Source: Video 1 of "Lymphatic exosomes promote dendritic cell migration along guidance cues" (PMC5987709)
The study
The authors collect exosome-rich vesicle fractions released by cultured human lymphatic endothelial cells, unstimulated or treated with TNFα, and test whether they affect the migration of human dendritic cells in several assays.

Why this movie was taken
It is the vesicle-free control of an endothelial transmigration assay; companion movies add the vesicle fractions. Mature human monocyte-derived dendritic cells were placed on a confluent monolayer of primary human dermal lymphatic endothelial cells on gelatin-coated glass, with vesicle-free culture supernatant. The endothelial cells were transduced to express the chemokine CCL21 (inferred from the text; the caption does not say). Single panel, widefield: brightfield in grey, dendritic cells labelled with the dye 5-carboxytetramethylrhodamine in red; the endothelial cells carry no dye. The methods give one image every 2.2 s for 40 min at 37°C; whether this file covers the whole period is unsure. No clock is printed; the white scale bar's length is not given.

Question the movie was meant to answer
Do the dendritic cells cross the endothelial monolayer in this control condition, how many, and when?

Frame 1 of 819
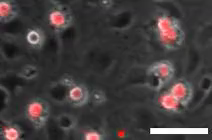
Mature dendritic cells have been placed on a sheet of lymphatic endothelial cells, and the test is whether they pass through it without added vesicles. In tissue, dendritic cells carry antigen to lymph nodes by entering lymphatic vessels: CCR7 on the mature cell senses CCL21 from the endothelium, and the cell squeezes between endothelial cells, most often where several of them meet (PMC11294460). Here they start on the exposed upper face, so crossing takes them down toward the gelatin, probably opposite to their entry route into vessels in vivo; most mouse leukocytes tested crossed lymphatic endothelium poorly in that direction (PMC5431648). The endothelium probably supplies CCL21 itself.

About eleven tetramethylrhodamine-labelled dendritic cells are in view, some cut by the edge, including two touching pairs. Most are compact with bright halos, as expected of thick cells sitting on the monolayer. Granular, ruffled margins beside several bodies suggest that they are already attached and extending lamellipodia or veils. The endothelial cells are flat and faintly outlined; the dark ovals spaced among them are probably their nuclei. A rounded, unlabelled cell may be a dendritic cell that took up little dye or a detached endothelial cell. A small, intensely labelled body without halo or ruffles at the lower edge may be a dying cell or fragment.

No crossing can be scored yet. A cell that crosses should lose its halo, flatten and darken, its dye thinning out as it spreads.

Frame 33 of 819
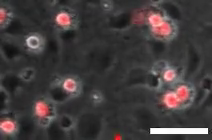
The dendritic cells are crawling over the endothelium, and none has clearly crossed in this first 70 s or so. They move up to about one body width in different directions, one leaving the field, so this is active motility rather than flow. The bodies still visible stay thick and haloed. The single cell above the lower pair draws in its broad, ruffled skirt, rounds up and shifts away, which probably reflects actin-driven probing and withdrawal rather than entry.

The new event is a dim, blurred dye-positive body that comes in at the field edge above the upper pair and, within about 20 s, slips past it to lie beside it, while the pair stays rounded. Spreading beneath the endothelium would not carry dye in from outside a cell at that speed, so this is probably an out-of-focus cell drifting above the sheet.

Darker, dye-free ovals have also appeared just below the upper pair, whose ruffled margin has drawn back, and near the lower edge, where a dendritic cell has just crawled away. They are about the size of the other dark ovals in the sheet, so they are probably endothelial nuclei uncovered rather than crossed cells or gaps.

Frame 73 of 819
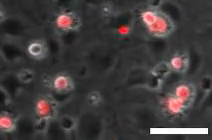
A new dendritic cell, or a dye-rich fragment of one, has probably settled onto the endothelium. The dim patch beside the upper pair first became a large, blurred body, then a small, sharp, intensely labelled one that slowed to a gentle drift. This sequence fits sinking into focus from above rather than spreading beneath the sheet. Its missing halo alone therefore cannot be scored as crossing.

The attached cells keep crawling over these roughly 90 s. The single cell above the lower pair moves more than a body width away with dark, spiky protrusions around its front, while the rounded structure beside it stays behind, so that probably belongs to the endothelium or an undyed cell. The upper pair shifts together without separating. Different headings suggest local searching, perhaps CCL21-stimulated, rather than a shared gradient.

No dendritic cell clearly flattens, darkens and loses its halo in place, so no crossing can be scored by about 160 s.

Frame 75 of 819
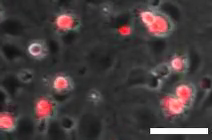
The dendritic cells barely change position or shape over these roughly 4 s, and none crosses. Their tetramethylrhodamine signal jumps about 1.7-fold in total, almost everywhere at once, too synchronously for separate cells to be responding, so this is most likely an acquisition, display or compression change rather than biology.

The extra signal also spills in fringes beyond the cell bodies, so it cannot show which cells or membranes carry dye. The faint tint now seen in ruffled margins, in the rounded, unlabelled cell and in a small, dark, haloless body near the edge beside the lower pair is therefore no evidence of labelling. That edge body has been dark and haloless since the start. It could belong to the endothelium, be debris, or be a cell that crossed before the recording, but no entry was seen here.

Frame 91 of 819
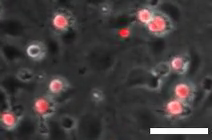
The dendritic cells keep crawling and reshaping on top of the endothelium, and none crosses in these roughly 35 s. The cell above the lower-left one moves over half a body width toward it, and the edge cell moves inward. Both close pairs loosen, with the lower partner of the lower pair compacting while thin, dark projections reach out at its base. These contacts are therefore probably transient rather than firm adhesions. Several bodies stay round and haloed with ruffles on one side; the upper-left cell's ruffles lie opposite its small displacement, so they may be trailing or retracting membrane rather than a leading front. The endothelial outlines hardly move.

The dye signal is back at its earlier level within about 4 s, so the brief jump left no lasting change in the cells.

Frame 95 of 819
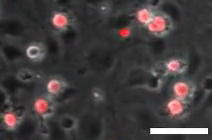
The dendritic cells keep probing the endothelial surface, and none crosses in these roughly 9 s. The single cell above the lower pair changes most: it shifts back about a third of a body width toward the rounded structure it had left behind, and its round body becomes smaller and elongated along its path. Ruffled membrane trails on the far side, while fine projections extend toward the structure, which keeps its rounded outline. This fits a brief, actin-driven reversal of polarity. Whether the structure is the cell's own veil, an undyed cell or endothelium is still open. The smaller profile could also be the start of squeezing downward, but the body stays bright, so this is not yet entry.

Elsewhere, the lower partner of the lower pair becomes angular and keeps thin projections at its base, while the lower-left edge cell edges inward. The endothelial outlines otherwise hold still.

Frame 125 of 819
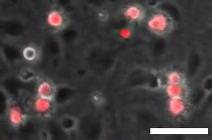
The dendritic cells are still searching and meeting one another on top of the endothelium, with no crossing in these roughly 66 s. The single cell above the lower pair reverses again and crawls over to join it, making a row of three. It regains a round, bright body, which argues against my earlier suggestion of early squeezing. The ruffled structure beside it thins away as it leaves, so that was probably its own veil being retracted; only a short bright strip remains beside the dark endothelial area.

Contacts form and break at similar speed: the upper pair separates as its left partner crawls off, while the two lower-left cells come to touch. This supports transient adhesion, although the cells could also be converging on favourable endothelial sites. The upper pair's larger, lobed member stays put and may be two overlapping cells.

The rounded, undyed cell withdraws its side ruffle and shifts slightly, behaviour that favours a poorly labelled dendritic cell. The small, intensely labelled body hardly moves.

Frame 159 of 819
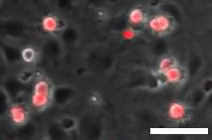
The dendritic cells keep exchanging partners on top of the endothelium, and none clearly crosses in these roughly 75 s. The row of three splits: the lowest cell stays almost in place while the upper two crawl away together, opening a gap of more than a body width. Their joint departure suggests contact or following, though both could be responding to the same endothelial cue.

The leading cell then swings back toward the dark endothelial area, and its body becomes smaller and darker with a weaker halo. That is the direction expected if it is thinning or starting to push under the sheet, but it remains rounded and similar darkening has reversed before, so it is only a candidate for crossing.

The lower-left pair presses closer together as it moves, so this contact lasts longer than the others. The larger upper-right body now shows two distinct lobes, supporting two overlapping cells. The upper-left cell moves away from dark ruffles on its far side, consistent with trailing membrane.

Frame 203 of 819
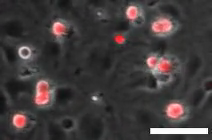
The dendritic cells are still probing the top of the endothelium, and none has clearly crossed in these roughly 97 s. The candidate beside the dark endothelial area stays round and brightens again as it crawls about a body width away with its partner, which argues against the entry I suggested earlier.

The more interesting site is now just behind that pair, where a smooth, dark, bright-edged area without visible dye opens within about 30 s and persists. It could be a thin dendritic-cell protrusion spreading on or under the sheet, or a local endothelial gap. The larger partner ends darker and angular, with spiky projections, so it is the cell to follow, but its body has not flattened.

The lower-left pair merges into one compact profile, then lengthens into two lobes again, showing reversible overlap. The upper-left cell now crawls toward its dark ruffles, so they may act as a leading front; my trailing-membrane reading does not hold throughout.

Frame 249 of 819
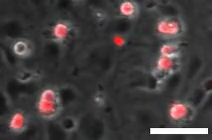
The dendritic cells are still exploring the top of the endothelium, and none clearly crosses in these roughly 100 s. The smaller cell of the middle pair crawls around its partner and pushes out a dark, spear-like projection beside a bright fold. The projection grows over about 30 s, broadens, then thins to a fine dark line that still reaches out at the end, so it is probably a sustained actin-driven probe or a veil seen edge-on. The cell body shrinks and dims somewhat, but without flattening it is not an entry.

The smooth dark area behind the larger partner becomes small and granular. That changing texture favours a dendritic-cell veil over the stable endothelial gap I had considered. A separate dye-free dark area emerges alongside it, where the sheet also looked dark in the first minutes, so this is probably endothelium uncovered as the veil and cells move off.

The lower-left pair travels together while still overlapping, so its contact is now the most durable. The uppermost cell loses its side ruffle and rounds up as it moves away, while the upper-left cell extends spikes on both sides, suggesting unsettled polarity.

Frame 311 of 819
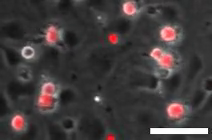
The dendritic cells keep re-polarising on top of the endothelium, and none clearly crosses in these roughly 136 s. The middle pair's smaller cell withdraws its dark spear, regains a round, haloed body, then extends a new projection on the opposite side. This reversal within about a minute fits a shifting actin front and argues against entry.

The upper-left cell is now the one to follow: its body narrows and loses much of its bright halo while dark spikes radiate around it. It could be gripping the sheet before pushing down, but the body is still thick, so this is only a candidate.

The two-lobed upper-right body contracts into one round profile without releasing a second cell, which weakens my two-cell reading, though stacking remains possible. The dark patch behind the middle pair stays as a rimmed oval as they shift away, so an endothelial gap is possible again.

The lower-left pair stays joined. A small, intensely labelled body comes in at the lower edge, close to where a similar one slid out in the first two to three minutes. It is probably the same loosely held cell or fragment, and its missing halo cannot count as crossing.

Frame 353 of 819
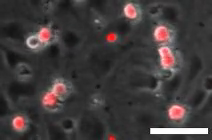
The dendritic cells are still gripping, releasing and re-polarising on top of the endothelium, and none clearly crosses in these roughly 92 s. The upper-left cell, my latest candidate, crawls to the rounded undyed cell while ragged dark membrane spreads on its far side. It then draws most of that membrane in and becomes a compact, haloed body, so its thinning was probably crawling or probing rather than entry.

The undyed cell stays still at first, then slides more than half a body width along its new partner within about 25 s. That fits a live, weakly labelled dendritic cell, but it could also be pulled by adhesion. The dark oval that the dyed cell leaves behind has lain in the same place since the start, so it is probably an endothelial nucleus rather than leftover veil or newly thinned endothelium.

The lower-left pair pivots without separating. The middle pair also turns late, while the formerly two-lobed cell approaches it. The rimmed oval shifts slightly with this turn, favouring an attached veil over a fixed endothelial gap.

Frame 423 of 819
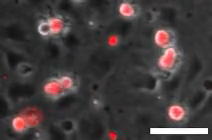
The dendritic cells keep crawling over the endothelium in persistent pairs, and none clearly crosses in these roughly 154 s. The smooth, round undyed cell first swings about another body width around the upper-left dyed cell within some 15 s, farther than the dyed cell itself moves, so simple dragging does not explain this step; release of a stretched attachment or its own motility could. The dyed cell then advances about a body width with dark spikes on its forward side, so here they probably mark an actin-driven front, and the undyed partner stays attached behind and follows, which favours towing by adhesion.

In the lower-left pair, the larger cell first looks dark and granular with little halo, then regains a smooth, bright, elongated body as the pair turns. This reversal points to a change of shape or height during crawling rather than entry. The middle pair rounds together, then separates into two lobes again with the smaller lobe shifted around.

Late on, a dim, blurred dye-positive body sweeps several body widths to the lower-left edge cell. Its speed and defocus favour a cell drifting above the sheet, not one spreading beneath it.

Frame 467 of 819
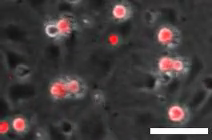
The dendritic cells are still crawling over the top of the endothelium, mostly in the same pairs, and none clearly crosses in these roughly 97 s. The blurred dye-positive body passes over the lower-left edge cell within about 25 s, then sharpens into an intensely labelled, haloless body at the field edge and nearly stops. The edge cell stays round and haloed, so this supports a cell or fragment sinking from above, as with the earlier settled body.

The lower-left pair advances about half a body width. Its smaller member is in front, surrounded by growing ruffles, so it probably leads while the larger cell follows by adhesion. The larger cell's inner side darkens, but its body stays thick, and similar darkening has reversed before.

The middle pair pivots about a quarter turn and draws out a narrow waist between its lobes. The rimmed oval hardly follows this turn, which weakens my attached-veil reading. The upper-left cell again advances behind dark spikes with its undyed partner in tow, supporting towing.

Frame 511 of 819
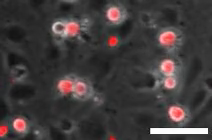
The dendritic cells are still crawling over the top of the endothelium, and none clearly crosses in these roughly 97 s. In the middle pair, the larger cell stays nearly in place while the smaller swings a quarter turn around it, then pulls out until the two barely touch. The ruffles it had on its outer side disappear as it moves, suggesting that its actin front has re-formed elsewhere. The rimmed oval breaks up just before the smaller cell reaches that site. That revives the veil reading over a fixed gap, although a gap could also have closed. The cell arriving there stays round and haloed, so it has not entered.

Both other pairs keep their order. The upper-left dyed cell advances behind dark spikes that fan out into a longer forward projection, while its undyed partner swings directly behind it, as expected of a towed cell. In the lower-left pair the smaller, ruffled cell still leads.

The formerly two-lobed cell lengthens sideways and grows fine spikes at one end, a sign of renewed polarity.

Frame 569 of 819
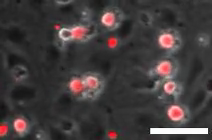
The dendritic cells keep pulling themselves over the top of the endothelium, and none clearly crosses in these roughly 128 s. The upper-left dyed cell changes most: its dark forward spikes sweep around the front and gather, then its round body stretches into them, dye reaching into finger-like extensions beside a dark, bright-rimmed veil. This fits a strong actin-driven front with cytoplasm flowing in behind it. The cell loses some halo, so it is a candidate for early entry, but similar thinning has reversed before. Its undyed partner becomes drawn out toward it, supporting towing through an adhesive contact.

The lower-left pair advances most of a body width. Its smaller leader briefly lengthens, then rounds up beside ruffles gathered on one side. The middle pair's smaller cell narrows toward the dark endothelial area, then swings back, regains a round, haloed body and separates, so this was probably another unsuccessful probe. The formerly two-lobed cell rounds up again as its side spikes shorten, so that polarity was brief.

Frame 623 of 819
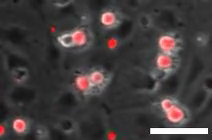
The dendritic cells exchange partners on top of the endothelium, and none clearly crosses in these roughly 119 s. The middle pair's smaller cell crawls about two body widths to the lowest cell, touches it within about a minute, then shifts around its side. Its former partner moves the other way, toward the formerly two-lobed cell, until their spiky, ruffled margins meet. Even long-lasting contacts are therefore reversible. A dark, dye-free area shows where the smaller cell had been. It matches one seen there before that cell arrived, and the departing cell remains thick and haloed, so this is probably endothelium uncovered again rather than a crossed cell.

The upper-left dyed cell keeps its forward spikes most of the way, then draws them in and becomes round and haloed again, which argues against the early entry I suggested. Its undyed partner tapers to a point on the far side, as if stretched between the dyed cell and an attachment to the endothelium.

The lower-left pair overlaps, then separates into two bodies again while advancing about half a body width. The smaller cell still leads behind fanned ruffles.

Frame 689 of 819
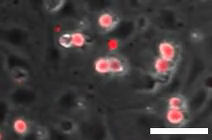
The dendritic cells are still crawling and re-pairing on top of the endothelium, and none clearly crosses in these roughly 145 s. In the lower-left pair, the smaller cell pulls ahead behind its fanned ruffles until a gap opens. In the last 45 s or so the larger cell speeds up and closes it. That could be active following or recoil of a thin tether, so simple towing is not proven. The leader's ruffles then shrink to a rim and its body darkens, making it a weak candidate for entry, since such darkening has repeatedly reversed.

The undyed cell rounds up toward its pointed far end, and its dyed partner slips back about a third of a body width before recovering. This recoil supports tension between an anchored rear and the dyed cell's grip.

The two upper-right cells press together beside a shared ruffled margin, while the smaller cell of the lowest pair shifts around its partner and partly separates. The intensely labelled lower-edge body drifts out of the field, so its disappearance is not crossing.

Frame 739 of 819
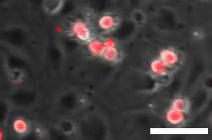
The dendritic cells keep re-polarising on top of the endothelium, and none clearly crosses in these roughly 110 s. The upper-left dyed cell reverses most strongly. Its forward spikes disappear, its undyed partner slides behind or over it until the two form a single profile, then reappears on the opposite side within about 20 s as long spikes fan out at the dyed cell's new front. The partner's sharply tapered rear shortens just before this slide, leaving a small ruffled patch, so release of an anchored tail probably helped drive it. Its brief disappearance was overlap, not entry.

The lower-left pair also changes course, moving about one and a half body widths to contact the small, intensely labelled body, which shifts only slightly. The larger cell is now ahead while the smaller cell's ruffles lie behind, so the fixed leader–follower order I described no longer holds. The smaller cell rounds up with a bright rim, weakening it as an entry candidate.

The upper-right pair pivots beside its persistent rimmed, ruffled area without separating, and the lowest pair barely changes.

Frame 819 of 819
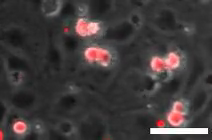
The dendritic cells finish by gathering into tighter groups on top of the endothelium, with no clear crossing in these last roughly 175 s. The undyed partner first reappears between the upper-left dyed cell and the uppermost cell. The two dyed cells then close around it and touch, probably by crawling and adhesion. The partner thins to a bright crescent, then is no longer distinguishable. Overlap is more likely than entry, as it has vanished this way before, but the crowding prevents certainty. The joined cells end thick, with knobbly margins that suggest ruffling or blebbing.

The lower-left pair takes the small, intensely labelled body into its outline within about 90 s. This could be overlap or engulfment, but not crossing. The upper-right pair pivots and loosens beside its persistent rimmed area, while another intensely labelled body appears next to the otherwise stable lowest pair.

Over about 30 min, if frames are 2.2 s apart, this control shows vigorous surface crawling and reversible contacts but no definite crossing. Crossings outside this field, or hidden under clusters, remain possible.

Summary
Mature dendritic cells enter lymphatics by sensing CCL21 through CCR7, gripping the endothelium with an actin-rich front and squeezing between its cells. Here they completed the gripping and searching but not, visibly, the passage. Times assume 2.2 s per frame, so the file covers about 30 min, not 40. About eleven dyed cells start attached and rounded, and two at the field edges are gone by about 2.5 min (frame 73). The other nine stay in view, crawling in differing directions and extending and withdrawing ruffles and spikes within a minute or so. Several narrow or lose halo, such as the upper-left cell at about 11 min (frame 311), then round up again. Contacts form and break: the lower-left cells pair by about 4.5 min and travel together, while the middle pair holds together until about 20 min and then re-pairs with other cells. By 30 min, eight of nine dyed bodies sit in pairs. The endothelial sheet stays in place; most of its dark ovals are probably nuclei, covered and uncovered as cells crawl over them.

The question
No definite crossing is visible, so the count is zero and no time can be given. Frames 311, 511 and 819 each show nine thick, mostly haloed dyed bodies (the lobed upper-right one counted once). Two companion movies show what crossing looks like: a cell loses its halo and either spreads into a dim patch of dye or becomes a dark, irregular, dye-poor cell that persists and crawls. At least one such cell appears in Video 2 and at least three in Video 3. No lasting change of this kind occurs here; the only dim patches are blurred bodies drifting in from above. The candidates, near frames 159, 311 and 569, all reversed. The movie therefore answers clearly for isolated cells but only partly overall. Widefield cannot resolve height, crowding hides some contacts, and the undyed cell's disappearance near the end is unresolved. One small field over about 30 min gives no crossing rate, and one field per companion cannot establish a vesicle effect.

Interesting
1. Dendritic cells form lasting, mobile pairs, and the upper-left one appears to tow an undyed partner until its anchored tail releases (frames 353–739). This could reflect adhesion between cells or shared attraction to endothelial cues. Pairing is clear; towing is likely for the steady advance, but at about frame 355 the partner swings farther than the dyed cell moves. Test with sparse two-dye mixtures, adhesion blockade and traction-force imaging.

2. The lower-left pair takes a small, intensely labelled, haloless body into its outline after frame 739. That body never ruffles, so it may be a dying cell or fragment being engulfed, although mature dendritic cells are generally considered less phagocytic. Confidence is low, since overlap looks the same. Test with a viability dye, a pH-sensitive label and confocal imaging.

3. Dendritic cells repeatedly probe beside one dark endothelial area, where a rimmed oval appears, breaks up and recurs (frames 203–819). In other cultures, dendritic cells cross mainly where several lymphatic endothelial cells meet, and CCL21 is released there (PMC11294460), so this could be such a junction; it could also be simply veil membrane. Confidence is low to moderate. Test by live imaging of VE-cadherin and tagged CCL21, with CCR7 blockade and comparison with random sites.

